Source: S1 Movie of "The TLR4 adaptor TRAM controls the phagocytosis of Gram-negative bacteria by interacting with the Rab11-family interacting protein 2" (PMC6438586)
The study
The authors use primary human macrophages and the human monocytic cell line THP-1 to test what TRAM, an adaptor protein used by the lipopolysaccharide receptor TLR4, and its possible partners do when macrophages meet bacteria. Most of the imaging is of fixed, antibody-stained cells given killed bacterial particles.

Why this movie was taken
It is the live-cell companion to the fixed-cell images, using living bacteria and a tagged protein. THP-1 cells stably express TRAM-mCherry (lentiviral). Live E. coli carrying a GFP plasmid (pZE27GFP) were added. The display colours are swapped: TRAM-mCherry is shown green and the GFP-expressing E. coli red. Single panel, no siRNA or drug mentioned. The caption gives a period of 13 min 14 s. The file has 829 frames but only about 135 distinct ones, so many are repeats; the true interval is not stated (about 6 s if even). No clock or scale bar is visible in the first and last frames.

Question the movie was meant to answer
Where is TRAM-mCherry in the cell relative to the bacteria, and does its distribution change over time?

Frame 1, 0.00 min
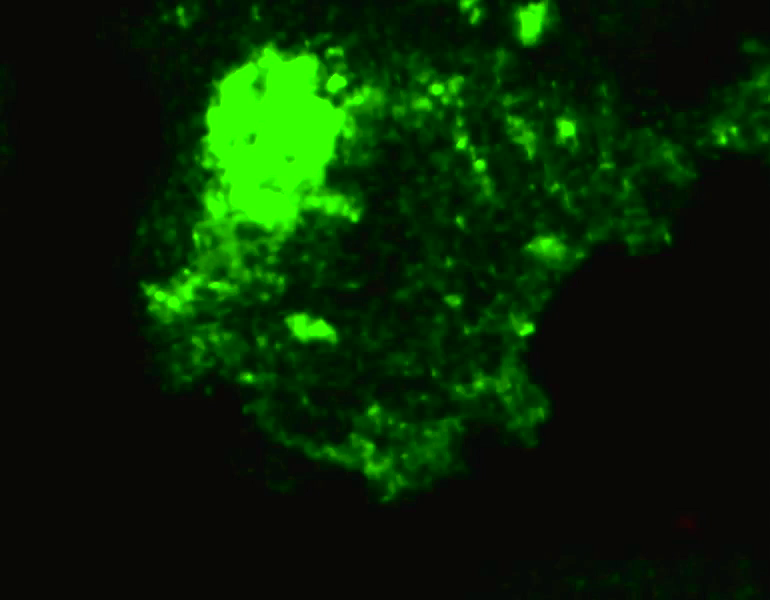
The cell is a THP-1 macrophage-like cell that senses Gram-negative bacteria through TLR4 and can engulf them. TRAM is the adaptor that links activated TLR4 to TRIF. From other work, myristoylated TRAM sits on the plasma membrane and endosomal membranes, and in human monocytes and macrophages also in a perinuclear recycling compartment. TLR4–TRAM–TRIF signalling from endosomes or phagosomes drives IRF3 activation and interferon-β. Live E. coli present LPS on a particle that must be enclosed in membrane, so the experiment probes whether TRAM is delivered to the site of uptake, and from which pool.

At the start, the cell holds most of its visible TRAM-mCherry in one large, compact store, probably the Golgi/recycling region, though the signal is saturated and overexpression may enlarge it. The dim area beside it is probably the nucleus. Smaller TRAM-positive spots, likely endosomes or vesicle clusters, are scattered through the cytoplasm, and weaker signal reaches the irregular, spread margin, where it suggests membrane folds or ruffles. The only hint of GFP-E. coli is a faint spot outside the cell, well clear of its edge. No TRAM-coated bacterium is evident, so this is a baseline before obvious engagement in this focal plane.

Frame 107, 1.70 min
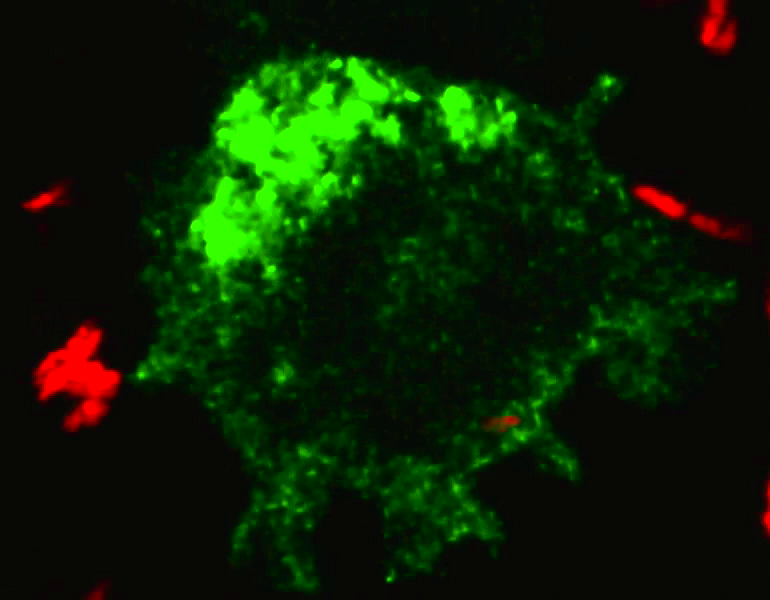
The macrophage has met its first bacteria and is reaching outward while its internal TRAM store loosens. Several GFP-E. coli, single and clumped, have reached the surroundings. By 1.41 min a pair touches or nearly touches one flank, and by 1.70 min a clump lies just off a pointed protrusion on the opposite side. The margin extends and withdraws TRAM-positive folds within tens of seconds, probably through actin-driven ruffling. It did so before the bacteria came close, so this may be constitutive sampling rather than a response to LPS.

The compact store has spread into a patchy crescent around the dim, probably nuclear, area, with a separate cluster further along the same edge. Endosomes may be dispersing from the recycling region, but cell movement or a focus shift could contribute.

One faint bacterium overlaps the cell near its ruffled border from 1.41 min. It has no distinct TRAM rim, so it may be an early uptake or simply lie above or below the cell.

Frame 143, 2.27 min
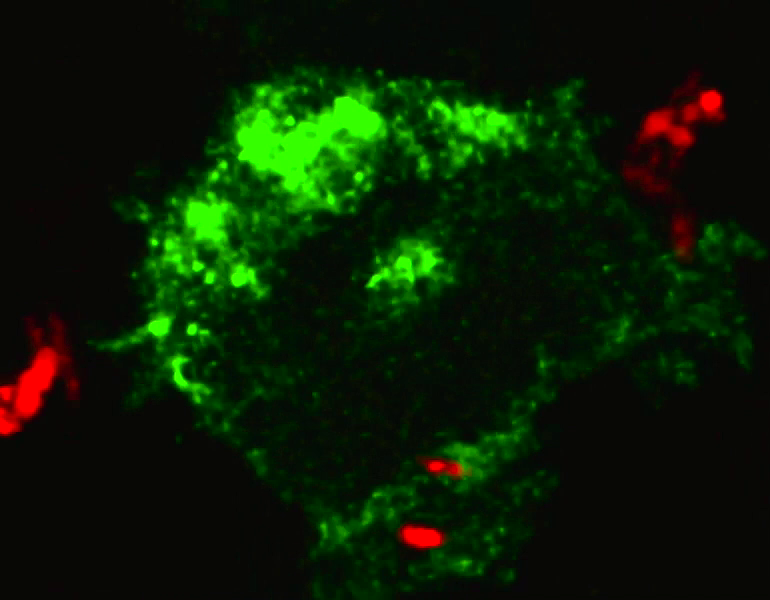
The macrophage is redistributing TRAM from one large store into several smaller pools while it holds its first bacterium. The faint bacterium at the ruffled border has brightened and stayed with the cell as the margin shifts, whereas outside bacteria keep changing position, so it is probably captured, though enclosure is unproven. A second appears within the same lobe at 2.08 min and is a full rod by 2.27 min, probably by tilting or entering the focal plane. Neither has a complete TRAM rim; the TRAM-rich patch beside the first may be only folded membrane.

The crescent's lower end breaks into discrete spots, probably endosomes moving toward the flank facing the clump. There a thin protrusion touches the clump, but it separates again, and an empty curved TRAM structure lies nearby. A new cluster builds from about 1.99 min over the dim area, so that area may not be purely nuclear, or vesicles may lie above or below the nucleus. Focal drift could contribute.

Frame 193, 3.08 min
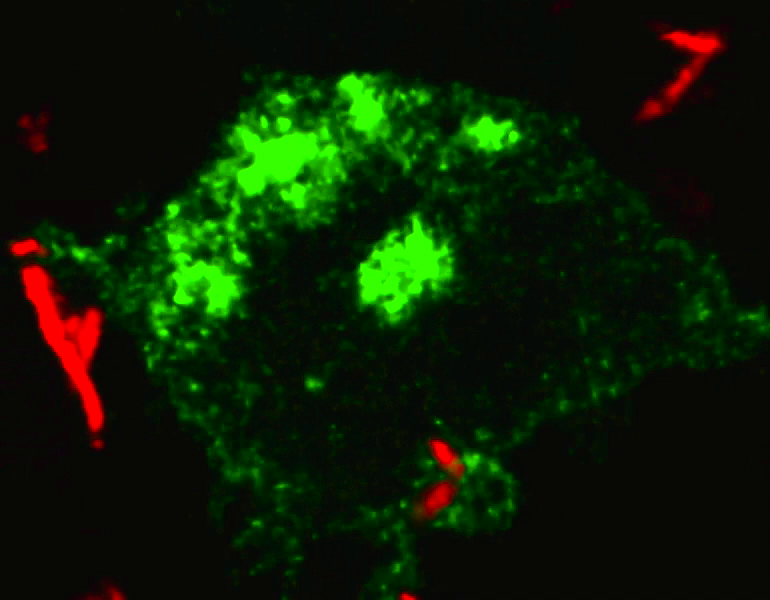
The macrophage is regrouping its TRAM stores into separate compact pools while drawing the two bacteria at its ruffled border together. The cluster over the dim central area grows steadily from 2.27 to 2.95 min, while the large store shrinks and splits. Endosomes may be gathering there along microtubules, but no stream of vesicles links the two, so a pool rising into the focal plane is at least as likely.

The flank spots I suggested were moving toward the clump instead coalesce into a cluster inside the cell, and the empty curved structure has dissolved. The thin protrusion on that side reaches the clump again by about 2.56 min, and by 3.08 min a broader fold touches the upper end of the chain-like clump, without wrapping it. In other macrophages, filopodia hold E. coli until a lamellipodium follows (PMC3791455), and this sequence resembles that.

The border lobe contracts and reshapes, and the lower bacterium moves inward until the two nearly meet, their separation falling by about 40%. A TRAM-positive patch stays beside the upper one, then opens into a loop next to the pair, probably a ruffle or forming cup. Neither bacterium is enclosed by a TRAM rim, so delivery to a phagosome is not yet shown.

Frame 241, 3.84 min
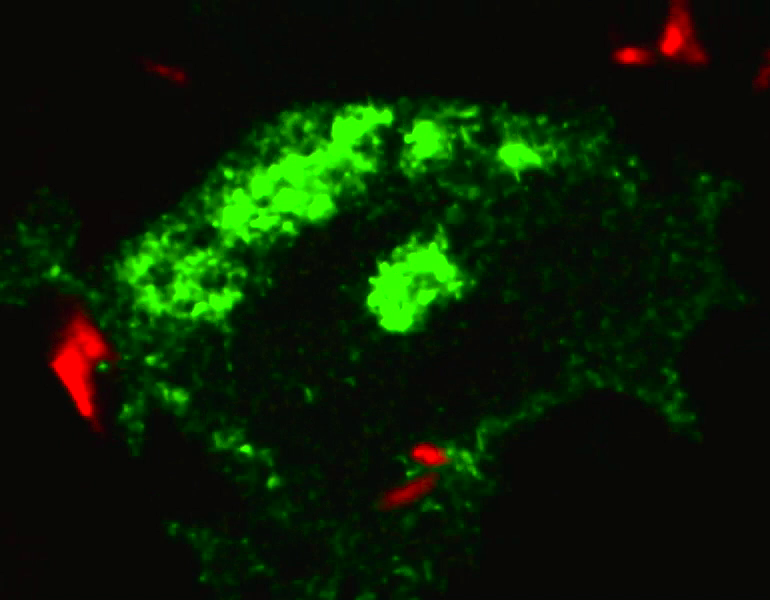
The macrophage is spreading around its bacteria while its main TRAM store stretches into a band along the margin. From about 3.46 min the store elongates toward the flank facing the clump, and the flank cluster loosens into a mesh. This fits a recycling compartment reshaping along the cell cortex, although the whole edge is also changing shape. The central cluster stays compact and does not visibly feed the bacteria.

The fold already touching the clump's upper end stays in contact, and a second one meets its lower end by 3.26 min, so the cell grips the chain at two points before the gap between them fills. By 3.84 min a TRAM-positive sheet extends past its upper end, while the clump's visible length has halved, probably by tilting, breaking up or leaving the focal plane. This is sustained engagement, not engulfment.

The loop beside the captured pair collapsed by about 3.33 min, so it was more likely a ruffle than a cup. The lower margin spreads beyond the pair, and a thin TRAM-positive strip now lies between the two rods, perhaps membrane, but neither has a rim. A third bacterium overlaps this lobe from 3.46 min, then disappears from the plane by about 3.74 min.

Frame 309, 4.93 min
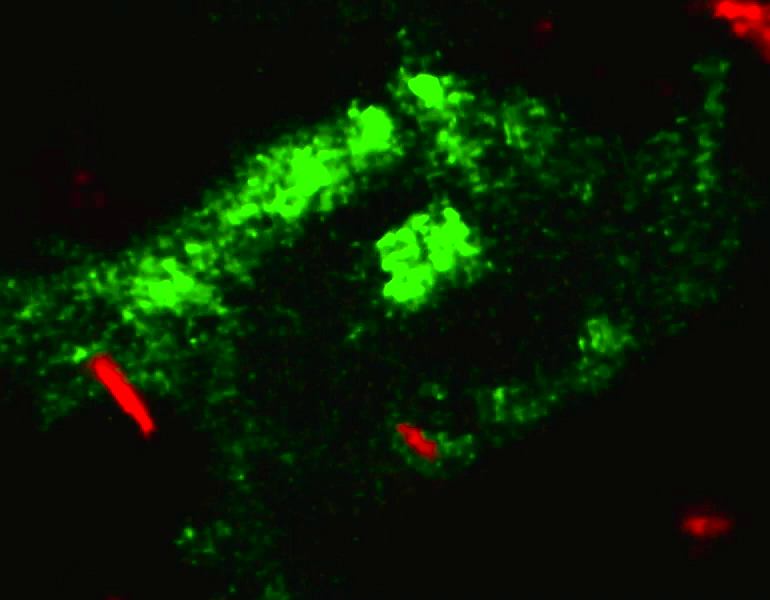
The macrophage is extending membrane around the flank bacteria while its cortical TRAM store thins and breaks up. The detached-looking fold above the clump becomes continuous with the cell body as a broad TRAM-positive sheet. From 4.39 min the clump dwindles, and by 4.93 min a single rod lies against the sheet, closer to the cell body. Its partners may have detached or left the focal plane, so uptake cannot be claimed.

At the opposite border, the lower captured rod fades from about 4.2 min and is gone by 4.76 min, without a TRAM rim. Loss of focus is likelier than killing, since GFP would rarely vanish so quickly. The lobe retracts while the neighbouring concave margin fills in. The remaining rod gains a partial TRAM arc by 4.93 min, possibly a cup, but the earlier loop was transient.

A thin protrusion forms from about 4.39 min on the upper margin, at the end of the cortical band away from the clump, and a bright TRAM cluster lies at its base by 4.93 min, with no bacterium there. TRAM-rich membranes therefore also move independently of bacterial contact, perhaps with cell spreading. The central cluster persists, becoming lobed.

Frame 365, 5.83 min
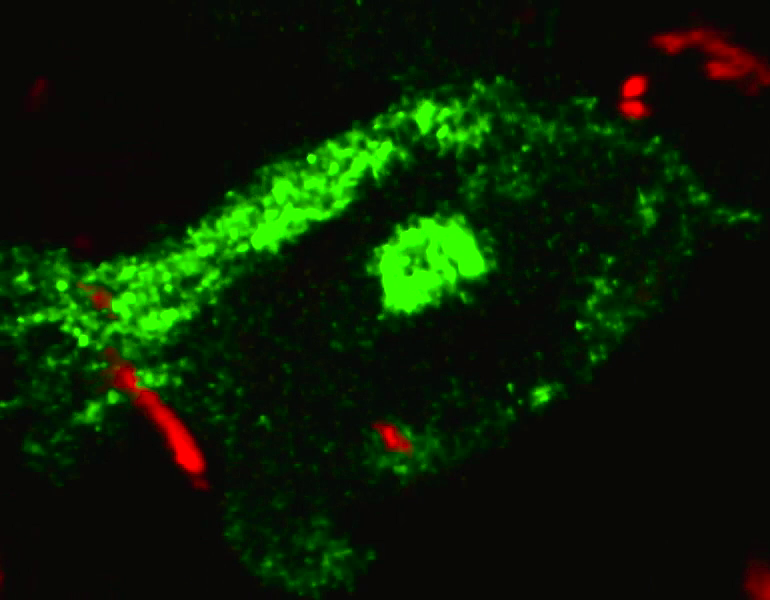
The macrophage is gathering its cortical TRAM pools into one band leading to the flank where bacteria are held. The pieces I described as breaking up rejoin by 5.83 min as a granular, continuous strip, so that thinning was rearrangement rather than loss. Vesicles probably spread along the cortex, although flattening of this margin would also align them.

At the flank, the rod keeps one end against the TRAM-rich membrane while its dim tail lengthens into it, so its visible length grows by about half. From about 5.63 min a short faint rod overlaps the band just beyond that tail, either a second bacterium or the bent end of the same long one. It may be partly internalised or just tilted above or below the cell; no TRAM sleeve surrounds it. A TRAM-positive lobe advances on the rod's other side.

At the far upper corner, a lobe swells and meets incoming bacteria at about 5.31 min, then flattens as one stays end-on against the margin through 5.83 min. This is a new contact, with no local TRAM pool.

The captured rod's partial arc reduces to a patch on one side, weakening the cup reading. The central cluster becomes a denser ring with a dim core by 5.38 min, but holds no visible bacterium. The protrusion at the band's end retracts and its basal cluster disperses.

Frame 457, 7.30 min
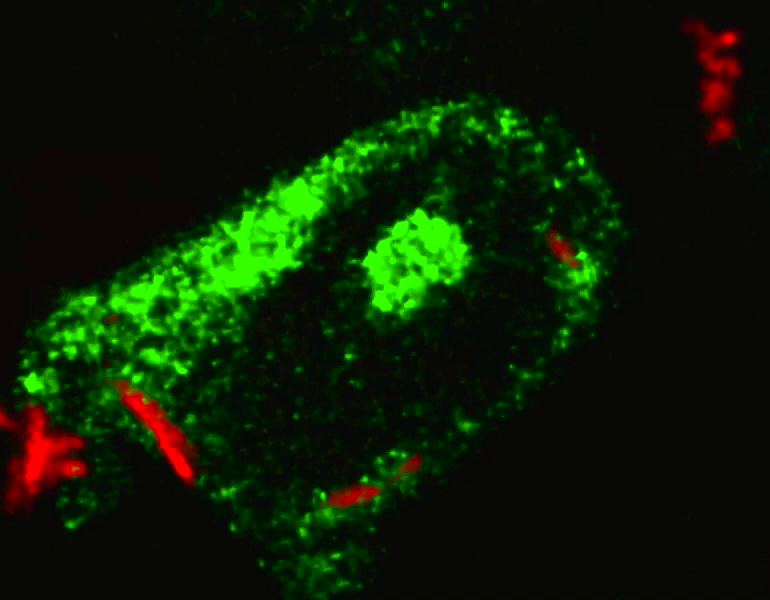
The macrophage is pulling in its outer lobes while keeping hold of several bacteria, and one bacterium at the far edge now lies beside a compact TRAM pool. The pool was there first: it is present from about 5.5 min, whereas the rod fades into view only from 5.92 min, already within the cell outline. TRAM borders the rod on several sides at 6.02–6.11 min, then lies mainly at one pole. The two stay paired through 7.30 min, moving inward as the margin retracts. This fits a bacterium under or inside the cell beside existing endosomes, and does not show TRAM recruited by it.

The flank lobe withdraws abruptly between 6.81 and 7.06 min, probably through actomyosin contraction, and its TRAM compartment spreads into a broader mesh. An empty ring there at 7.06 min could be a macropinosome. The flank rod stays anchored at one end while its dim tail shrinks. The faint neighbour vanishes by 6.07 min, yet a spot returns in line with the tail at 7.30 min, so it is probably one object drifting through the focal plane. A new clump reaches this flank.

At the lower border, a second rod reappears from about 6.8 min, perhaps the one lost earlier, again with only patchy TRAM. The bacterium at the upper corner slides along the margin and fades by about 6.7 min. The central pool persists without visible transfer to bacteria.

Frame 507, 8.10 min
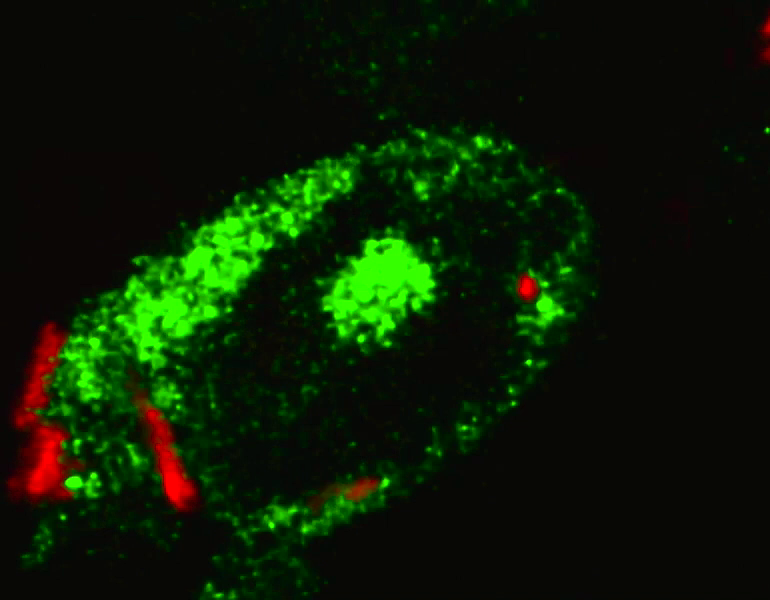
The macrophage is rounding into a more compact cell, and its body begins to move toward the flank where most bacteria are held. The central pool, the cortical band and the far-edge bacterium all shift that way from about 7.3 min, while the flank clump stays in place, so this is cell movement rather than drift of the whole field. The band as a whole keeps pace with the central pool; only its brightest part goes further, up to about twice as far. Endosomes may be travelling along the cortex, or the retracting flank may be compacting them.

From about 7.5 min a long rod lies against that flank above the clump and stays there as granular TRAM fills the adjoining lobe. The older flank rod now has TRAM-bearing cytoplasm on both sides and a dim inner end, so it may sit in a membrane cleft, but no sleeve is visible. The faint spot beyond that end persists to about 7.7 min.

At the far edge, the TRAM patch loosens around 7.70–7.83 min, then condenses beside the bacterium again by 8.10 min, so their pairing is less stable than I suggested. The bacterium shortens to a spot, probably by turning end-on. At the lower border, TRAM forms a strip on the remaining rod's outer side, consistent with enclosure but one-sided.

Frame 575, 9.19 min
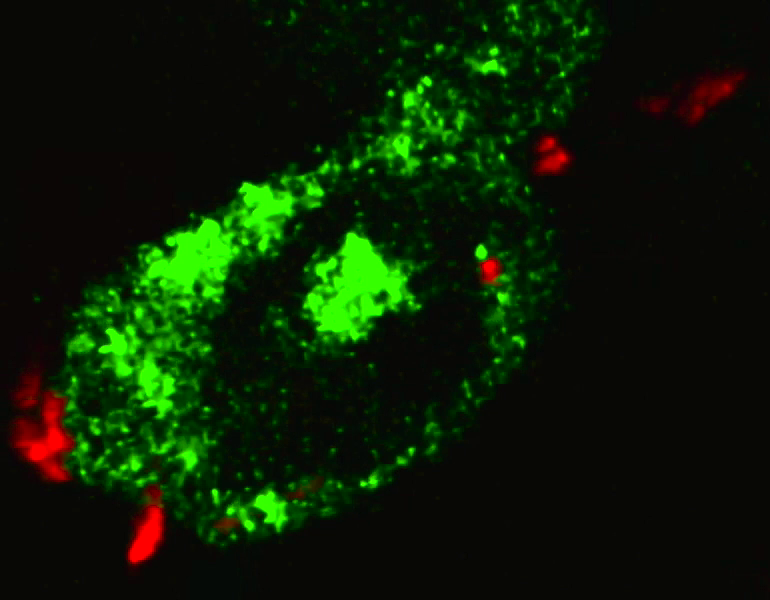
The macrophage is filling its bacteria-holding flank with TRAM-bearing membrane while one rod slips outward from it. The cortical band spreads toward that flank and splits into separate pools by 9.19 min, probably as endosomes redistribute, although the lobe is also compacting. From 8.65 min the older rod projects progressively outside, until only a dim inner tip meets the cell. Its outer end moves out by about the length of a short bacterium while the nearby margin hardly shifts, so the rod itself slid or swung outward. It is therefore mostly extracellular, weakening my cleft reading.

The lower border gives the best candidate for uptake: from 8.47 to 9.02 min, two dim rods lie within a TRAM mesh, with signal on both sides. By 9.19 min TRAM condenses between them as they fade, so a stable phagosomal coat is still not shown.

At the far edge the TRAM patch disperses while the bacterium stays with the cell; a new spot then appears on its other side, suggesting passing vesicles. A TRAM-positive lobe, probably a neighbouring cell, meets the upper margin from 8.83 min, and a bacterium lodges in the notch between them by about 9.0 min. The central pool continues its shift toward the flank.

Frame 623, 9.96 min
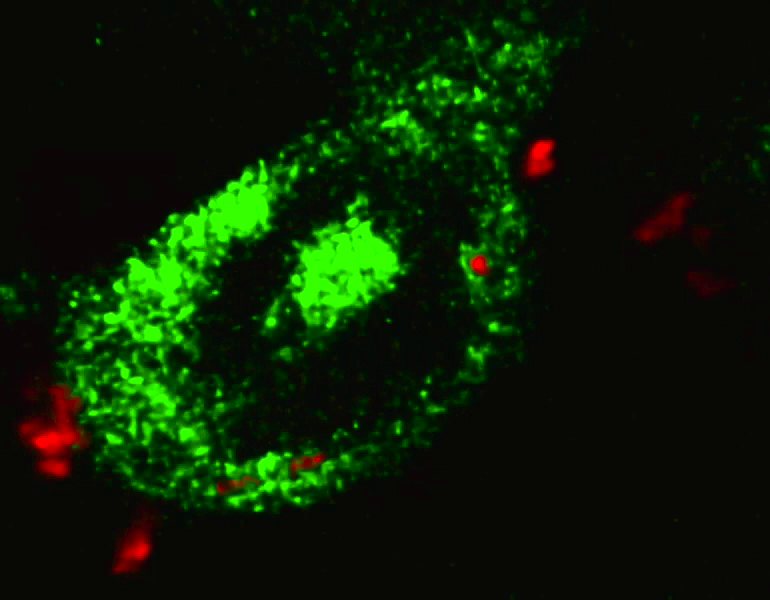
The macrophage is contracting its lower border and carrying two bacteria inward with it, which strengthens the case that they are held by the cell. The pair stays in the TRAM mesh as the margin retreats, and by 9.71 min both rods lie end to end along the cortex with TRAM-positive strips on either side. Their earlier fading was therefore not loss, more likely a focus change. At 9.83 min TRAM briefly clumps between them, then spreads again, so they may sit in membrane pockets or new phagosomes among mobile endosomes, without a stable coat.

The older flank rod, by contrast, remains outside. Its bright part stands clear of the margin, but a dim, probably out-of-focus inner end still reaches it at 9.96 min, so it seems tethered by that end rather than released. A bacterium also stays in the notch below the upper lobe throughout, a lasting contact with no TRAM pool beside it.

The far-edge bacterium moves with the cell and gains a TRAM patch on its inner side at 9.96 min, but earlier patches there dispersed. The cortical band becomes more granular, with one dense pool at its end away from the bacteria-holding flank. Small TRAM spots appear beside the central pool from 9.83 min, perhaps budding vesicles, with no visible traffic to bacteria.

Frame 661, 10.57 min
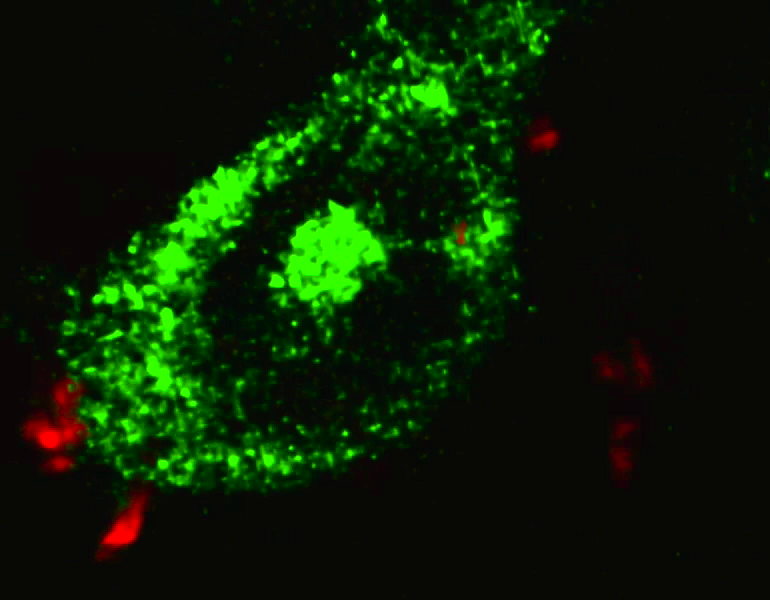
The macrophage is building new TRAM pools while its cortical band thins, and one pool forms around the far-edge bacterium. After dimming at 10.17 min, that bacterium reappears, and TRAM-positive spots gather beside it from 10.48 min. By 10.57 min they form a cluster mostly on its outer and lower sides, whereas the earlier patch lay inward. Endosomes probably converge there, but the bacterium fades as the cluster grows, so this is not yet a closed coat. A sparse row of spots spans part of the gap to the central pool, a first hint of a link, seen only at 10.57 min.

A second compact pool appears in the upper lobe at 10.17 min and enlarges with no bacterium touching it, so TRAM clustering still does not require contact. That lobe now looks continuous with the macrophage, making my neighbouring-cell reading less certain.

The lower pair fades by 10.17 min and is gone by 10.36 min as the surrounding mesh loosens. Focus loss is likely, leaving their uptake unresolved. The older flank rod's inner tip meets the margin again.

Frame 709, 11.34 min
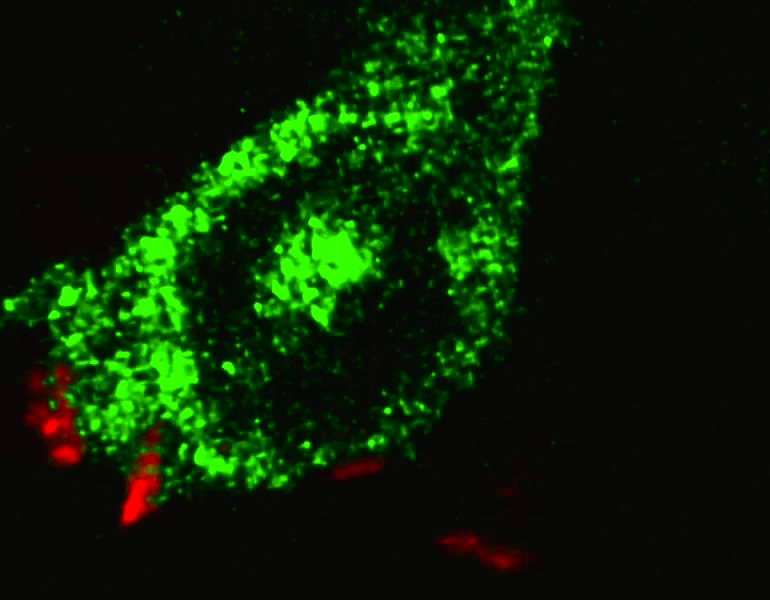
The macrophage is taking its older flank rod back into its border, making this rod again a candidate for early uptake. From about 10.7 min its dim inner end reaches steadily deeper, and by 11.34 min roughly half the rod has TRAM-bearing cytoplasm on both sides. The outer end also moves inward, by nearly the length of a short bacterium, so the rod is shifting into the cell and not only tilting. TRAM condenses in the cortical band from 11.21 min and forms a dense patch just beyond the inner tip by 11.34 min, perhaps endosomes gathering near a forming cup. There is still no sleeve, and the earlier inward phase reversed.

The same flank sends out a TRAM-containing protrusion above the clump from 11.21 min, without wrapping it.

The far-edge bacterium dims inside its TRAM cluster and is barely detectable by 10.96 min; the cluster then loosens, while the row of spots toward the central pool does not persist, weakening the idea of a delivery route. The notch bacterium also fades, by about 11.2 min. The upper-lobe pool breaks up by 11.34 min and the central pool becomes patchier. A rod brightens along the lower margin from about 10.7 min, without a TRAM rim. A faint blur was already outside this margin while the pair was still visible, so it is probably a different bacterium.

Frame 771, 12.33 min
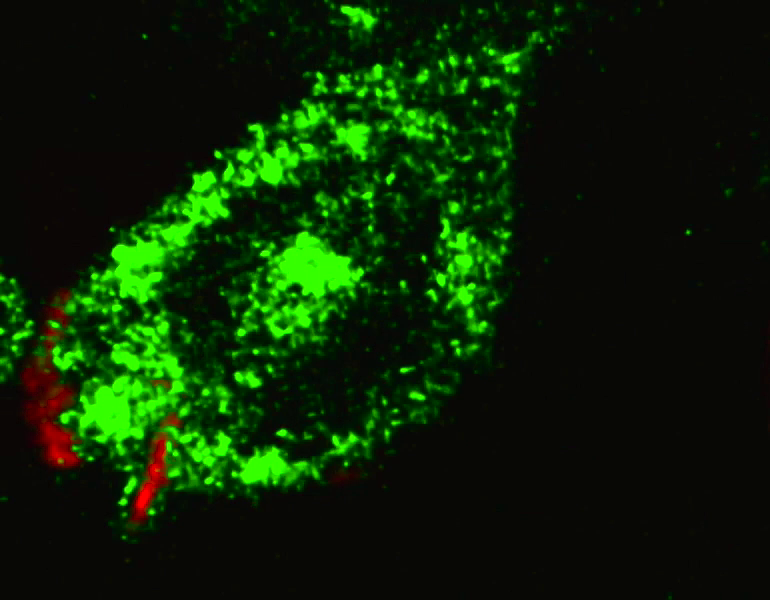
The macrophage is concentrating TRAM in the flank lobe between the clump and the older rod, and by 12.33 min it sends TRAM-bearing membrane along that rod. The dense patch beyond the rod's tip disperses by 11.50 min, so it was not a lasting cup-associated store. A new pool appears nearer the clump at 11.68 min and enlarges through 12.33 min, probably by endosome clustering, though lobe compaction may contribute. It does not surround either target.

By 12.33 min TRAM spots flank the rod's outer half and reach past its exposed tip, the nearest yet to a sleeve. This could be an advancing phagocytic cup, but it is discontinuous and only just visible.

The protrusion above the clump withdraws by about 12.00 min, leaving bacteria along the flank. TRAM-positive material then appears beyond them, perhaps a fold or neighbouring cell. The upper lobe also pulls in. Another pool condenses at the lower border as the rod beside it fades, without coating it. The central pool persists.

